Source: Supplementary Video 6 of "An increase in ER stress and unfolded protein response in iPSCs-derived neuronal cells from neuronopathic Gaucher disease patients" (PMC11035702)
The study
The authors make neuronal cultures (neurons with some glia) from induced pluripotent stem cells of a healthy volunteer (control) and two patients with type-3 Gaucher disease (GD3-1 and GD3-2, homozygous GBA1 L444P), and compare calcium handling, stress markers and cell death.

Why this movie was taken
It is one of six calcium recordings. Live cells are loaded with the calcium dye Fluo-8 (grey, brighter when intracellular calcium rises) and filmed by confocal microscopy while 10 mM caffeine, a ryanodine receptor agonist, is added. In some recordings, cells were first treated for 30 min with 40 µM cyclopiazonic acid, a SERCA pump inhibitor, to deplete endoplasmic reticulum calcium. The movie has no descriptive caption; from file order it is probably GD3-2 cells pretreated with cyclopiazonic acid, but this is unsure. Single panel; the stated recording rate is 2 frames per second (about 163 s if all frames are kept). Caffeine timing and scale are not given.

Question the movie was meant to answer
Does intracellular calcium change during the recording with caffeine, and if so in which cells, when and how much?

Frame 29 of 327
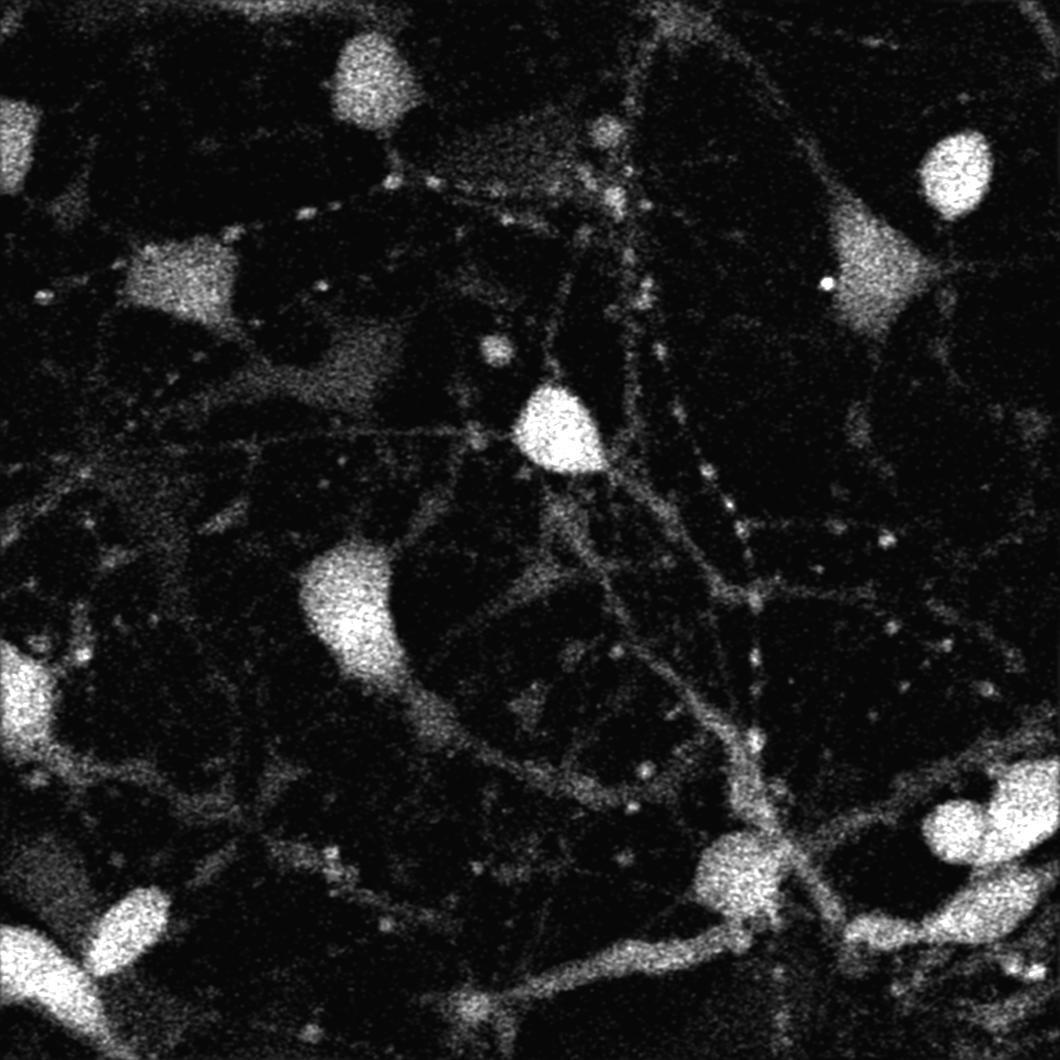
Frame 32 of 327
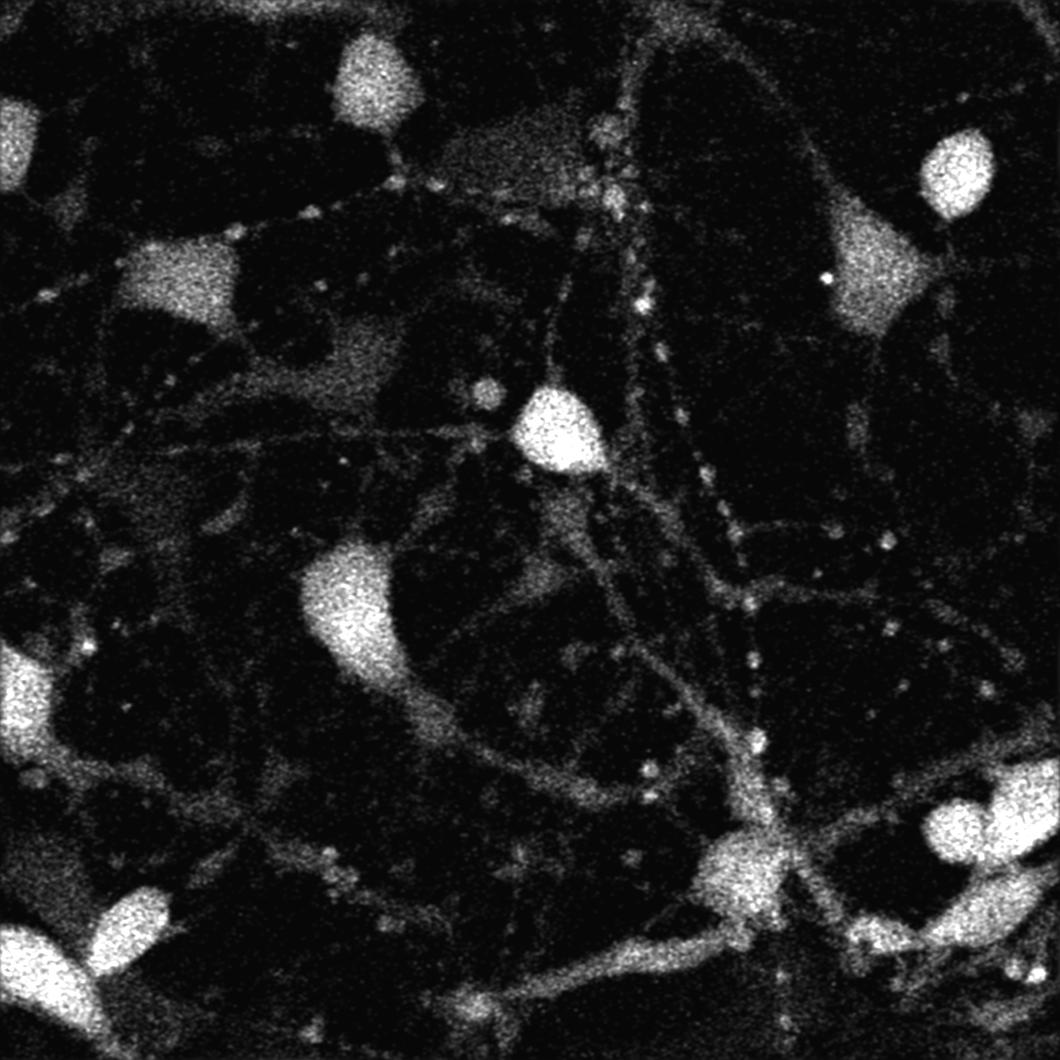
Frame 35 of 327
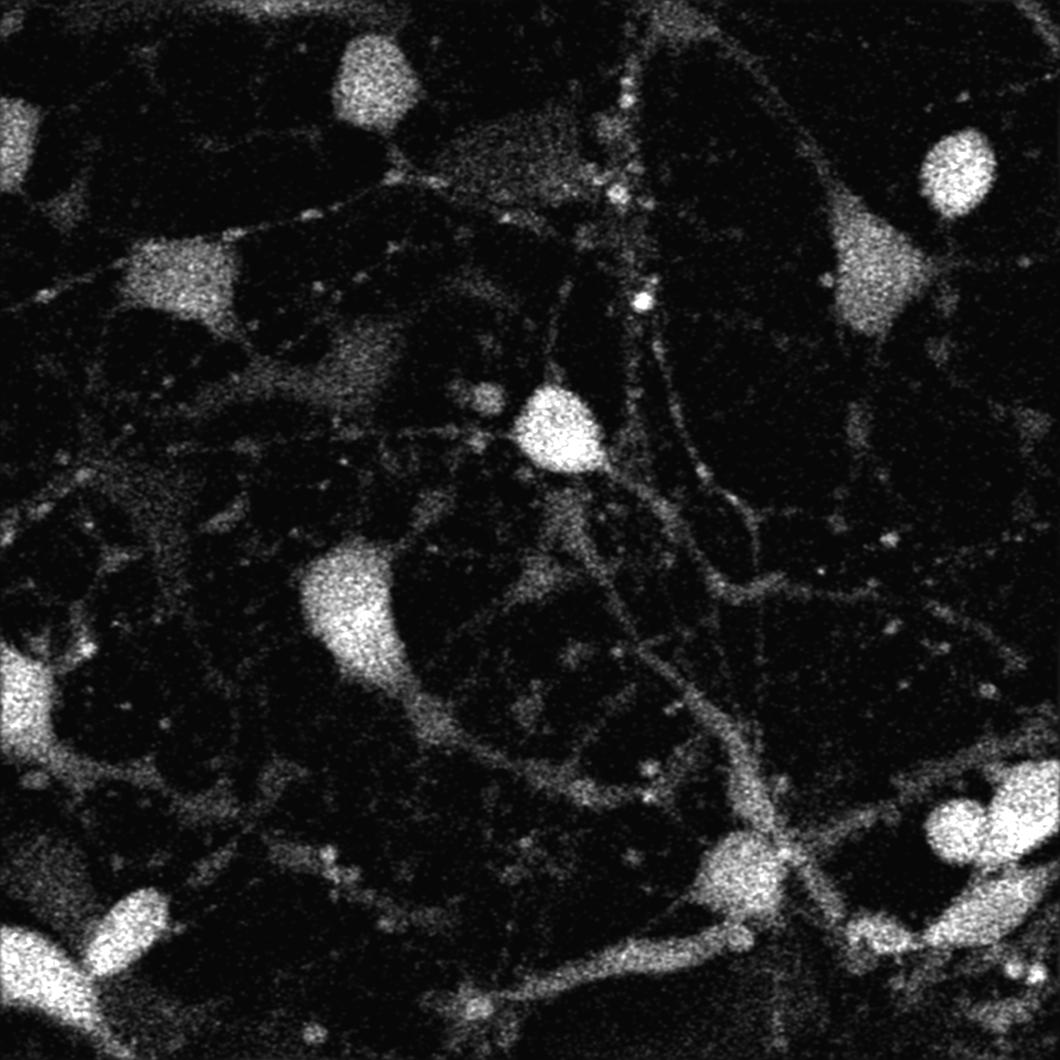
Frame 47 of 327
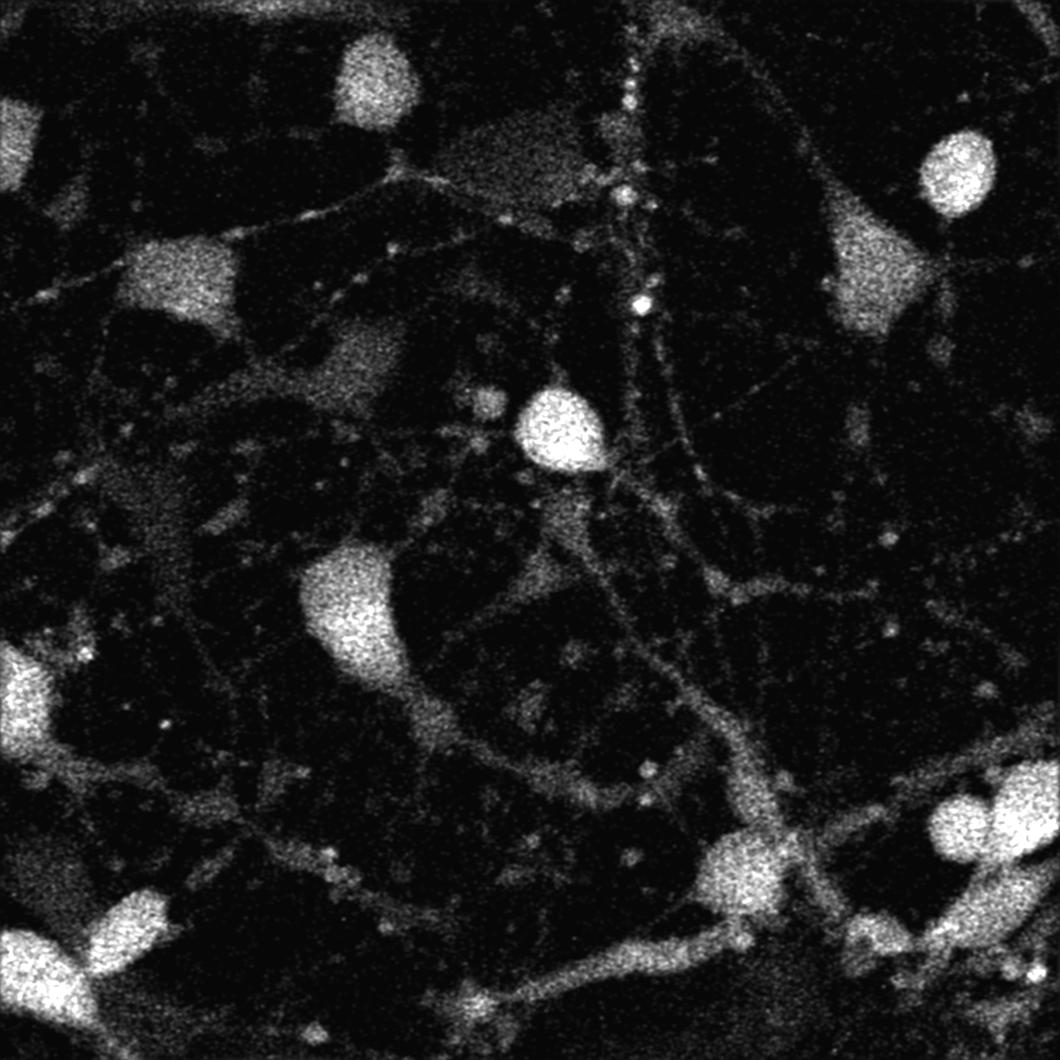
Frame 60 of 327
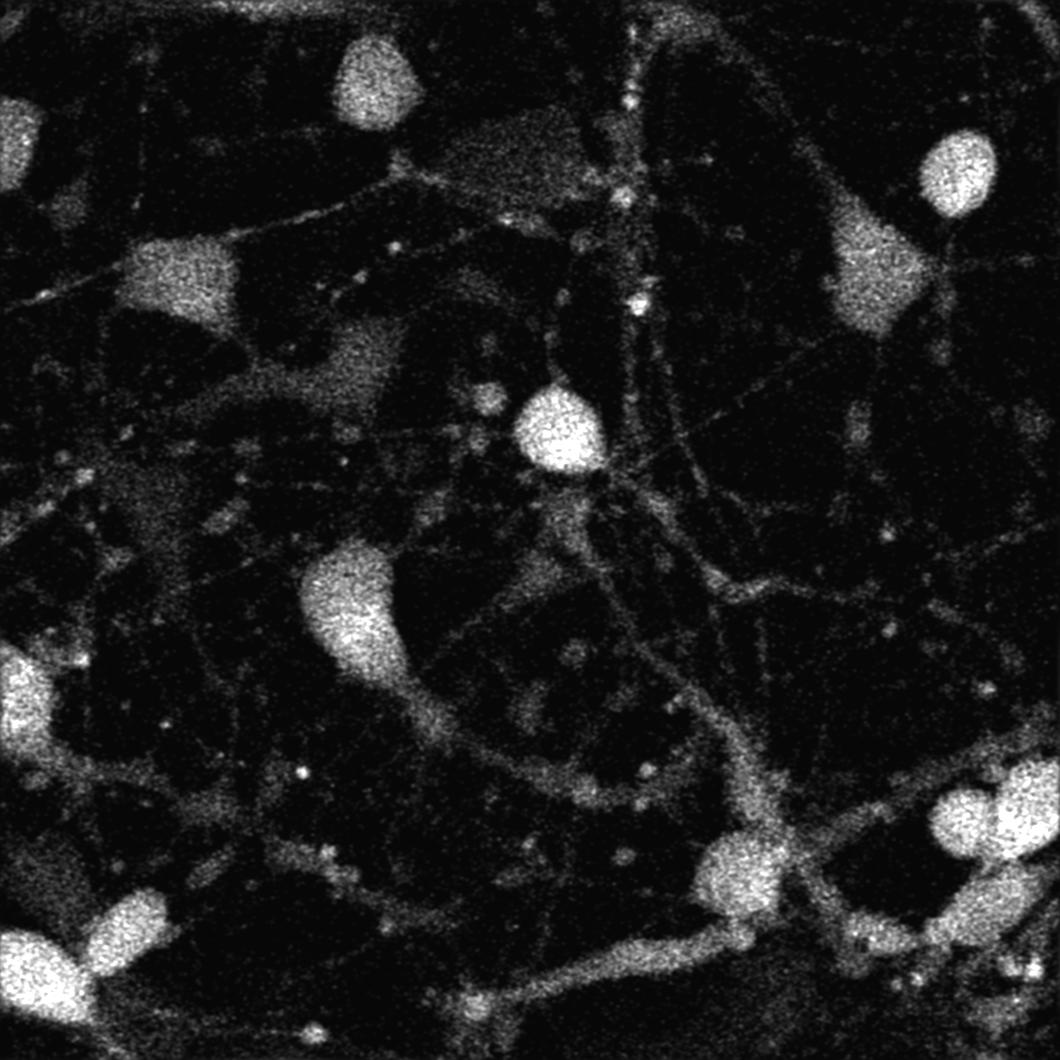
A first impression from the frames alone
The beaded branch may have detached or snapped under tension instead of only leaving focus. Seen: the lower stretch carries discrete beads to frame 32 and is nearly gone by frame 35. At the same time the neurite it crosses changes from a fairly straight line into a kinked, wavy one near the crossing (clear in frames 35 to 60), then straightens again by about frames 75 to 102. A bead on the upper stretch of the same branch becomes compact and bright at frames 32 to 38 and stays for tens of seconds. Inference: a taut branch released at its lower attachment would slacken its partner, lose the lower stretch abruptly and gather cytoplasm at a recoiling upper part. The notes favour a focus change, but focus alone does not readily explain a kink at the crossing. Two fine threads later seen in this gap do not settle it: at least one was already faint at the start, and the other could be the thinned branch. If detachment is right, beading can precede mechanical failure by about 3 s.

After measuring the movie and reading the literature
One beaded nerve branch suddenly released tension
In one branch of one movie, a thin nerve process beaded, its swollen lower end vanished between two frames, and its upper beads sprang back, which suggests a sudden local release of tension, although a break in the branch is not proved.

What could not be tested comes first. There is no z-stack, membrane label or calcium-independent dye, and no tool calls remain. The claim rests on one event in one branch. Recoil was also not largest beside the lost bead, which speaks against a simple clean cut there.

The first reader suspected that a beaded branch had snapped instead of leaving focus. The branch is smooth until frame 25 and beaded from frames 26-27, when debris begins to sweep downward, probably as fluid is added. Over the next frames the elbow beads and a side thread are drawn down about 10 px, and the crossed neurite bends with them. A bead at the junction with the bundle swells and brightens.

Between frames 32 and 33 that bead disappears. In the same step 10 of 11 matched peaks in the branch corridor move up, with the largest mean upward shift of 22 steps, and the side thread returns to its original height. Individual matches are noisy, but the common direction and the separate side thread support a release of tension. Somata and bundle show no comparable step; one debris blob does shift, as it does in other steps.

The lower stretch then loses about two thirds of its signal by frame 34. Fading runs broadly from base to elbow, but two windows break the order and the lowest windows partly recover later. Dye escape or drainage is thus a possible reading, not a demonstrated one. A thin strand that moved with the branch stays in the gap, so full detachment is unsupported; it may be a remnant or a companion fibre. Some later change of focus is also likely, since new fine threads appear elsewhere.

Two parts of the first account fail. The kink begins before the loss, and its later wave cannot be told from baseline. The upper knob starts to brighten at frame 31, before release.

No repeat is confirmed in the 5 other movies. In movie 5, a faint bead string dims and a chain of puncta collapses after the presumed addition, but neither was measured. Lost puncta in movies 1, 3 and 5, and one more in this movie, were not followed.

The paper shows only soma calcium for what appears to be this field. Fast beading under fluid force is known, as is the balance of axon tension and adhesion. What may remain new is the sudden failure at a swollen attachment bead, seen once, and best used as a caution about fluid addition.

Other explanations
Base bead or adhesion carried off, branch otherwise intact and draining or relaxing (about 14%): for, flow moves debris and a strand persists; against, the lower stretch loses about two thirds of its signal, but this does not exclude it. Focus change (about 11%): for, single plane, partial return of the lower strand and fine threads appearing elsewhere after about frame 40; against, one-frame sideways and upward bead return with nearby structures little changed. Sudden change of flow at frame 33 (about 7%): for, the debris blob shifts in the same step; against, it jitters in others, and somata and bundle drift smoothly. Calcium fall or redistribution into the knob (about 6%): for, Fluo-8 reports calcium and the knob brightens; against, the knob starts earlier and calcium does not explain the bead return.

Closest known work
Nearest: PMC8785443 (opened, passages): fluid puffing induces axonal varicosities in cultured neurons in about 5 s, partly reversible. Same: fast beading under fluid force. Different: dissociated mouse neurons, and the passages read do not describe a bead vanishing with recoil. PMC7886671 (opened, passages): review; puffing plain Hank's buffer suffices; also undulations and swellings after stretch. PMC5478281 (opened, passages): axon tension against adhesion controls zippering; networks can collapse when attachments fail; no fluid beading. PMC13342227 (abstract only): forces detaching neurites. Franze 2009 on neurite retraction above a mechanical threshold was seen only as a reference and may be closer. Left as possibly new: the one-frame loss of a swollen attachment bead with return of the upper beads, seen once.

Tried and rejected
Whole-field drift or focus jump at frame 33 as sole cause. Kink as slack after loss: it begins earlier. Knob as recoil product: it brightens earlier. Elastic retraction of the whole lower stretch: the y 658-663 bead moves little and fades in place. Not established: mass balance into the knob, separate speed of the fading front, count of other beaded neurites that survived. Ridge amplitude and automatic tracks of two beads were too noisy to use. A first cross-movie detector gave no output and a first puncta script failed; both were rerun.

